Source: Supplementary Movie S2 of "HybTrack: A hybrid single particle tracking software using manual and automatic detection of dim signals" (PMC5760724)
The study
The authors present a MATLAB program that follows single dim particles frame by frame, asking the user to step in when automatic detection is ambiguous. They test it on mRNAs in live cultured hippocampal neurons from MCP × MBS mice.

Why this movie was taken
It is an example of tracking several mRNAs in one stretch of dendrite. Endogenous β-actin mRNA carries 24 MS2 stem-loops bound by MCP-GFP, so one mRNA can appear as a bright spot; free MCP-GFP gives background in the cytoplasm. Wide-field fluorescence, shown in grey. Upper panel: time-lapse image, with coloured circles (red, green, blue) marking the tracked mRNAs. Lower panel: time-averaged image, a fixed picture, with the traces overlaid in the same colours. Acquired at 20 frames per second; printed clock 0.1 to 1.6 s. Axes are in pixels; pixel size is not given. No drug treatment is stated for this movie.

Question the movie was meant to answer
How does each marked mRNA move over time, and where does it lie relative to the others?

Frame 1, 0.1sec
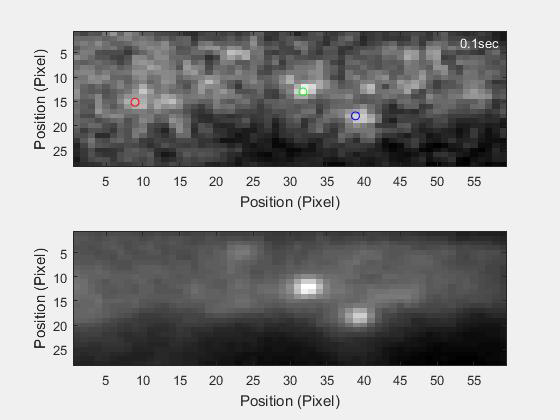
The dendrite is carrying endogenous β-actin mRNA, three copies or particles of which are about to be followed for under two seconds. Work in other neurons shows that these transcripts travel as ribonucleoprotein particles: kinesin and dynein carry them along microtubules in bursts, between longer spells of confined diffusion or anchoring. Anchored mRNA can then be translated near synapses, supplying actin to spines. Here MCP-GFP bound to the 24 stem-loops lights each particle, while unbound MCP-GFP fills the cytoplasm and reveals the dendrite against the darker space beside it. The tracking asks which particles are held and which are moving.

At 0.1 s, two neighbouring mRNAs stand out, one within the shaft and one close to its margin. Both coincide with compact peaks in the time-averaged image, so they probably remain nearly stationary, tethered or confined, during the averaged period. The marginal one could sit near a spine base, but no spine is resolved. The third mRNA lies well apart along the shaft, barely above free MCP-GFP, and leaves no compact peak in the average. It may be mobile, though a dim or out-of-focus particle would look similar. One frame cannot yet show movement or its direction.

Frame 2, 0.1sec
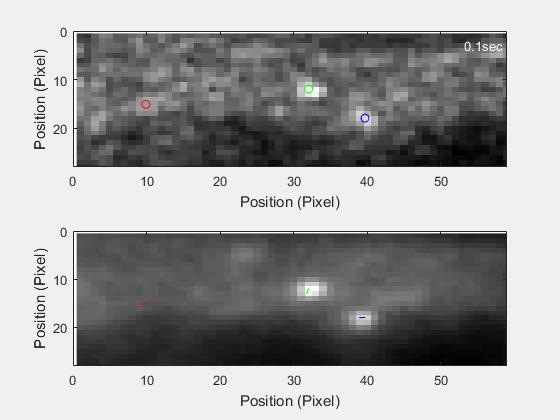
All three mRNAs stay essentially in place over what is probably a single 50 ms exposure, since the clock still rounds to 0.1 s. Each first trace segment is about one pixel long. The mRNA in the shaft steps mainly across the dendrite, while the marginal one and the distant dim one step along it. These unequal directions argue against the whole dendrite drifting, but steps this small could be thermal jiggling of a tethered particle or simply localization error, so they give no evidence of motor-driven transport.

The two neighbouring mRNAs remain compact and bright within their peaks in the average, which fits the idea that they are held, perhaps by cytoskeletal or ribosomal attachments. The dim mRNA is still a faint patch at its marker. Meanwhile most weaker speckles elsewhere rearrange, as expected from photon noise and fast-diffusing free MCP-GFP, so persistence is the better evidence for a real mRNA. By that test, one unmarked faint patch near the dendrite's opposite edge also stays, over a weak peak in the average, and may be another held particle.

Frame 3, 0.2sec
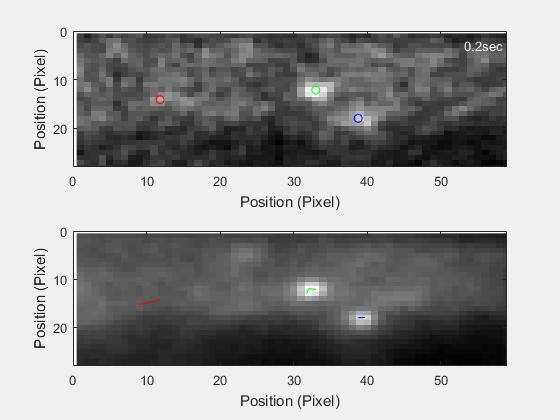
The dim mRNA now separates in behaviour from the other two. It advances about two pixels along the dendrite toward the neighbouring pair, in the same direction as its first, shorter step, while a faint patch persists at its marker. This supports the earlier suspicion that it is mobile, since a moving particle would leave no compact peak in the average. Two aligned steps do not establish a motor-driven run. If pixels are near 0.1 µm, which is only a guess, two pixels in one 50 ms exposure means about 4 µm/s, faster than the roughly 1 µm/s typical of motors in other work. Diffusion, or localization error on so weak a spot, therefore fits at least as well.

The marginal mRNA steps back along its first segment, and the shaft mRNA turns to move about one pixel along the dendrite. Reversal and turning within their peaks fit jitter of held particles. The three moves differ, so dendrite drift cannot explain them.

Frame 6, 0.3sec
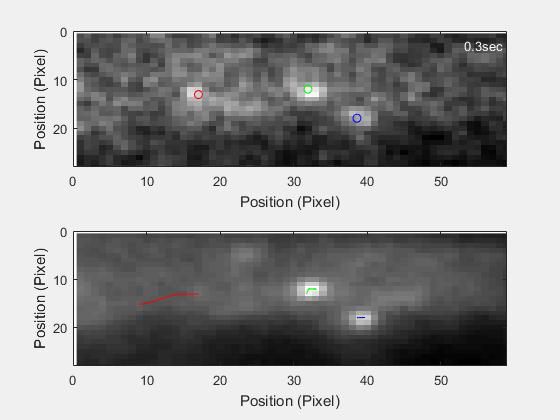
The dim mRNA now looks as though it is being carried along the dendrite, probably by a motor on a microtubule. It moves about five pixels further toward the neighbouring pair, in steps of one to two pixels. All five steps since the start share that direction, making about eight pixels in roughly 0.25 s. Diffusion would be expected to reverse more often, so the earlier preference for diffusion or localization error is weakened, though a short diffusive streak remains possible. On the guessed 0.1 µm pixel, the particle averages about 3 µm/s, fast beside the roughly 1 µm/s measured for this mRNA in other dendrites (PMC9804286). The frames cannot tell kinesin from dynein: the soma's direction is unknown, and in other work dendrites hold microtubules of both orientations (PMC5746200).

The particle also brightens into a compact spot, so a real mRNA is being followed; it has probably come into better focus.

The shaft mRNA slips back about one pixel and the marginal one holds its place, so both still behave as tethered particles while the third travels past stationary surroundings.

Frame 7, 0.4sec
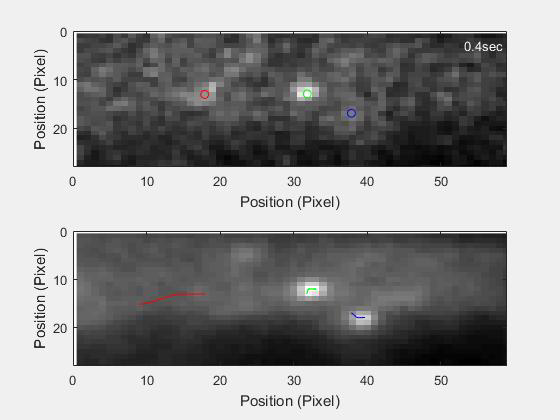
The mobile mRNA keeps moving along the dendrite in the same direction, though by only about one pixel, bringing its advance to roughly nine pixels without a reversal. The unbroken direction still favours motor transport over diffusion, but one short step cannot show whether the motor is slowing. Its spot looks dimmer, but the whole field darkens with it and the spot stands out from free MCP-GFP about as well as before. The particle has therefore not clearly lost light or left focus.

The marginal mRNA, by contrast, fades almost into the free MCP-GFP, far more than the field does, while its marker shifts about one pixel toward the shaft. With so little signal, that shift is more likely localization error than release from a tether. The particle may have moved out of focus, or GFP emission may have fluctuated; its strong peak in the average argues against early, permanent loss.

The shaft mRNA stays bright and steps about one pixel across the dendrite, back to where its trace began. That return is what a tethered or confined particle would do.

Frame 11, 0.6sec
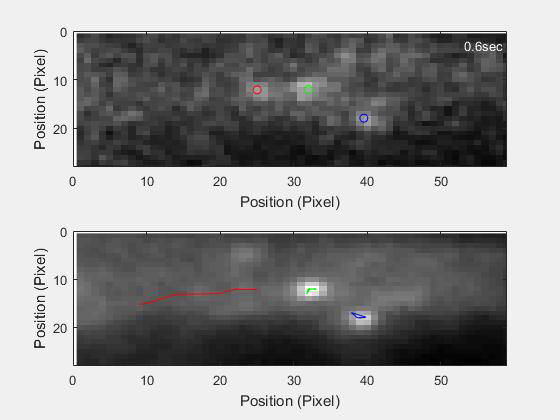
The mobile mRNA continues what looks like one sustained motor-driven run. It advances about seven more pixels along the dendrite in roughly 0.2 s, in steps of one to two pixels, so the short step noted earlier was not the start of a slowdown. It has now gone about 16 pixels in 0.5 s without reversing. Distance growing in proportion to time is expected of transport on a microtubule, whereas diffusion would slow and backtrack. The run has halved the gap to the shaft mRNA to about seven pixels, and the two now lie at the same level across the shaft. Whether they share a track is unknown.

The marginal mRNA regains its signal and returns to its peak in the average, so its fading was reversible, and the outward shift was probably localization error. The shaft mRNA wavers by about a pixel, still apparently tethered. In the last exposure all three spots lose close to half their light and blur together, while the dendrite around them hardly changes. A shared focus fluctuation would do this; loss of three mRNAs at once would be an unlikely coincidence.

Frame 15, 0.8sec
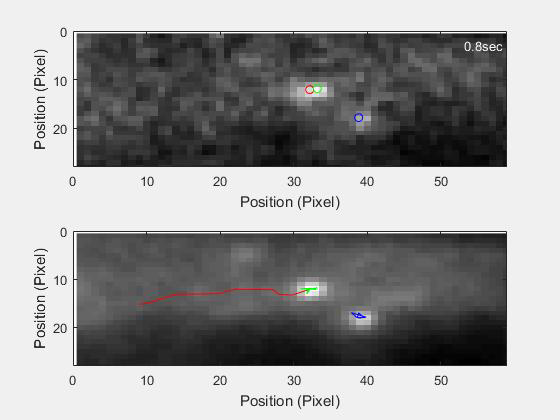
The mobile mRNA reaches the shaft mRNA without slowing, as expected of cargo still being carried by a motor. It covers about seven more pixels along the dendrite in 0.2 s, making roughly 23 pixels in 0.7 s with no reversal along the shaft. A one-pixel sidestep across the shaft and back may trace a curve in its track or be localization error.

The two spots have now fused into one bright, elongated patch, with markers about a pixel apart. This is probably their light adding up below the resolution limit; it does not show that the mRNAs have bound or joined one granule. They could lie on separate microtubules or at different depths. From here the tracks could also swap identities.

The shaft mRNA had already become compact and bright again before the overlap, so its dimming was temporary. It and the marginal mRNA shift by only a pixel or two, still consistent with tethering.

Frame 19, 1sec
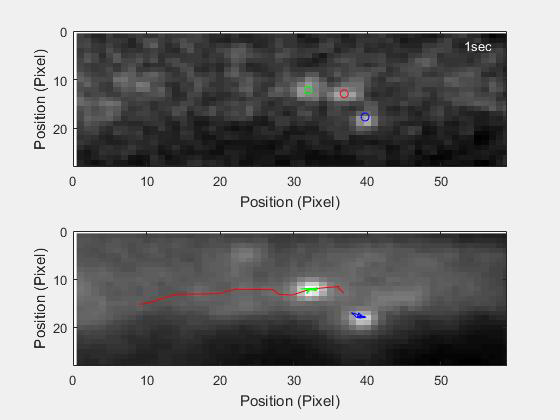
The mobile mRNA appears to pass the shaft mRNA and come apart from it, so the two probably only overlapped and did not join one granule. The fused patch is brightest just after the markers cross, then splits into two spots about five pixels apart, the rear one on the resident's peak in the average. Each is dimmer than the patch was, as expected if two particles' light had been adding up. An exchange, with the newcomer captured and the resident released, would look similar, and the two are too alike in brightness to tell apart; simple passage needs no coincidence.

The run shows no certain pause at the crossing. The marker leaps about four pixels, waits one exposure, then steps toward the marginal mRNA, but the light does not follow it: the patch stays centred on the resident at first, and only a faint shoulder lies near the marker an exposure later. The leap and the wait are therefore probably localization error within the overlap, and the separated spot hardly shifts across the shaft. Its last step is short, under one pixel, so a slight slowing remains possible.

The marginal mRNA brightens again and, like the shaft mRNA, shifts by only about a pixel, so both still look tethered.

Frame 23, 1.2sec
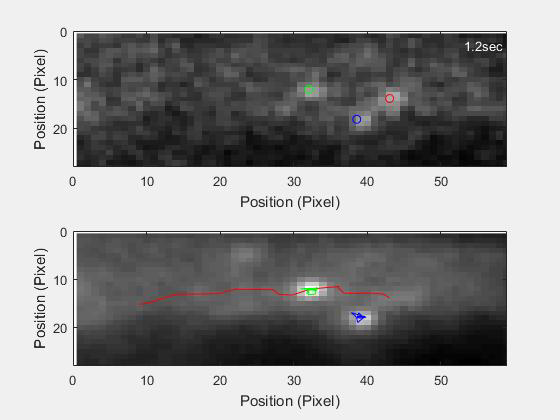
The mobile mRNA keeps running beyond the shaft mRNA, so any slowing at the overlap was brief, and lasting motor detachment there looks unlikely. It advances about six pixels along the dendrite in 0.2 s, in steps of one to two pixels, close to its pace before the encounter. That makes roughly 34 pixels in 1.1 s without a clear backward step. Keeping direction and nearly the same speed is what one cargo passing the shaft mRNA would do; an exchange of particles is still possible.

It also passes the marginal mRNA, staying about five pixels away across the shaft, so its track does not lead to that site. Its last step tilts about one pixel toward the margin, perhaps following a bend in its track.

The two residents shift by only about a pixel and stay at their peaks in the average, so neither seems dislodged by the passing cargo. The shaft mRNA weakens only slightly against the dendrite, well within its earlier reversible fluctuations.

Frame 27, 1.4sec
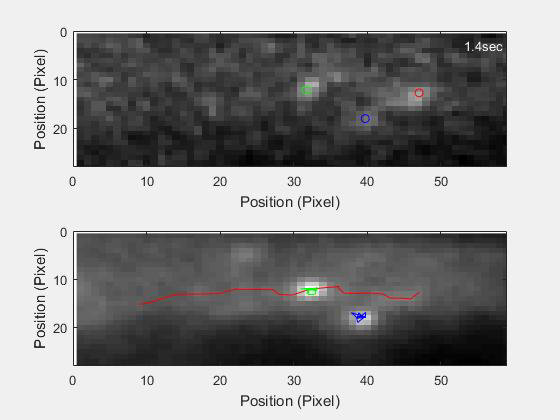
The mobile mRNA loses speed and almost stops, so its motor-driven run may be pausing. Its steps along the dendrite shrink from about two pixels to one, then one, then nearly none. It gains only about four pixels in 0.2 s against six in the previous interval, reaching roughly 38 pixels in 1.3 s. The spot dims midway but is bright again when it halts, so the stall is unlikely to be just a lost signal. Its light is then stretched back along the shaft behind the marker, so it may already be wavering in place. Opposing motors, a microtubule obstacle or brief detachment could each slow it. One exposure with almost no advance does not yet show that the run has ended or that the mRNA is anchored.

The mRNA also moves back about one pixel from the margin, undoing its earlier tilt; a small bend in the track or localization error would explain both.

The shaft mRNA stays at its peak in the average. The marginal mRNA fades again, and its one-pixel shift toward the shaft reverses by the next exposure, as in its earlier fading, so it probably remains tethered.

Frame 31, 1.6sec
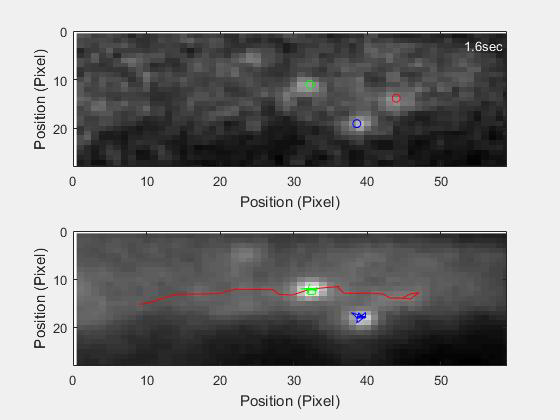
The mobile mRNA backs up for the first time: its one-way run has given way to a slow reversal. It returns about three pixels along the dendrite in 0.2 s, in steps of one pixel or less, under half its earlier pace. Its spot lags the marker at first, then dims at the retreated position, so the exact steps are uncertain. An opposing motor could be pulling it back, but a cargo that has lost its motor and is diffusing locally would look the same over four exposures. Nothing yet shows it anchored.

The marginal mRNA regains a compact spot and the shaft mRNA shifts by about a pixel at most between exposures; both remain near their peaks in the average, so they are probably still tethered.

Over 1.5 s, then, one mRNA travels a net 35 pixels or so past two nearly stationary neighbours in the same dendrite. Transport and retention thus appear to be set for each particle separately, not by flow or drift of the whole dendrite.

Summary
Β-actin mRNAs in this dendrite are handled separately: one travels while two nearby stay put. Work on this mRNA in other hippocampal neurons describes runs along microtubules broken by long rests (PMC5783941), and anchoring may hold some mRNAs where they are translated. MCP-GFP here reports mRNA position, not motors, tethers or translation.

From 0.1 to 0.8 s, the mobile mRNA advances about 23 pixels along the shaft without reversing, reaching the resident shaft mRNA. Their spots overlap, then separate by 1.0 s, as simple passage would produce. Its marker leaps and waits at the crossing, but its light does not follow, so no real pause is shown there. It keeps nearly its earlier pace and passes the marginal mRNA by 1.2 s. It almost stops by 1.4 s, about 38 pixels from its start, then backs up about three pixels by 1.6 s. Motor-driven transport probably explains the long run; the small retreat could be an opposing motor or local diffusion. Both residents shift by only a pixel or two, so they are probably tethered.

Movie S4 of the same study contains these very exposures within a 23 s recording. There the mRNA began its run before this clip, stayed within a few pixels of its stopping place for about five seconds, then ran back past the residents. The stop was therefore a rest between runs, and the last small retreat was not yet the return run.

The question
The movie answers this partly: motion and relative positions are clear, but identity across the overlap and physical distances are not. The mobile mRNA starts about 23 pixels from the shaft mRNA (0.1 s), closes to about seven (0.6 s), overlaps it (0.8 s) and separates beyond it (1.0 s). At 1.2 s it is past both residents, and it ends about 12 pixels beyond the shaft mRNA and seven from the marginal one (1.6 s). The residents stay about nine pixels apart, at their peaks in the average. An exchange of particles at the overlap is unlikely but not excluded, since the two spots are similar in brightness, and depth is unresolved.

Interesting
First, the mobile mRNA stops just beyond two residents and, in Movie S4, rests there for seconds before reversing. The faint elongated band at this place in the time average is mostly its own light: the live frames show none before it arrives. The site might favour stopping, or the run may have ended there by chance. Confidence is low. Many tracks through the site, with microtubules and synapses labelled, would show whether stops cluster there.

Second, a faint spot near the dendrite's opposite edge stands above its surroundings in most frames, and in Movie S4 it persists through all 23 s, though no marker follows it. It could be another held mRNA, or a fixed bright structure. Confidence is moderate that it is real and low that it is mRNA. Single-molecule FISH against β-actin in the same dendrite would test this.

Third, the run averages about 29 pixels per second, roughly 3 µm/s on a guessed 0.1 µm pixel, and continues past a resident. Directed runs of this mRNA in other dendrites average about 1 µm/s (PMC9804286), so this could mean unusually fast transport, on a track the resident does not block. Persistent direction is well supported, but the physical speed is uncertain. Calibrated pixels, acute inhibition of kinesin or dynein, and two-colour tracking would test both.

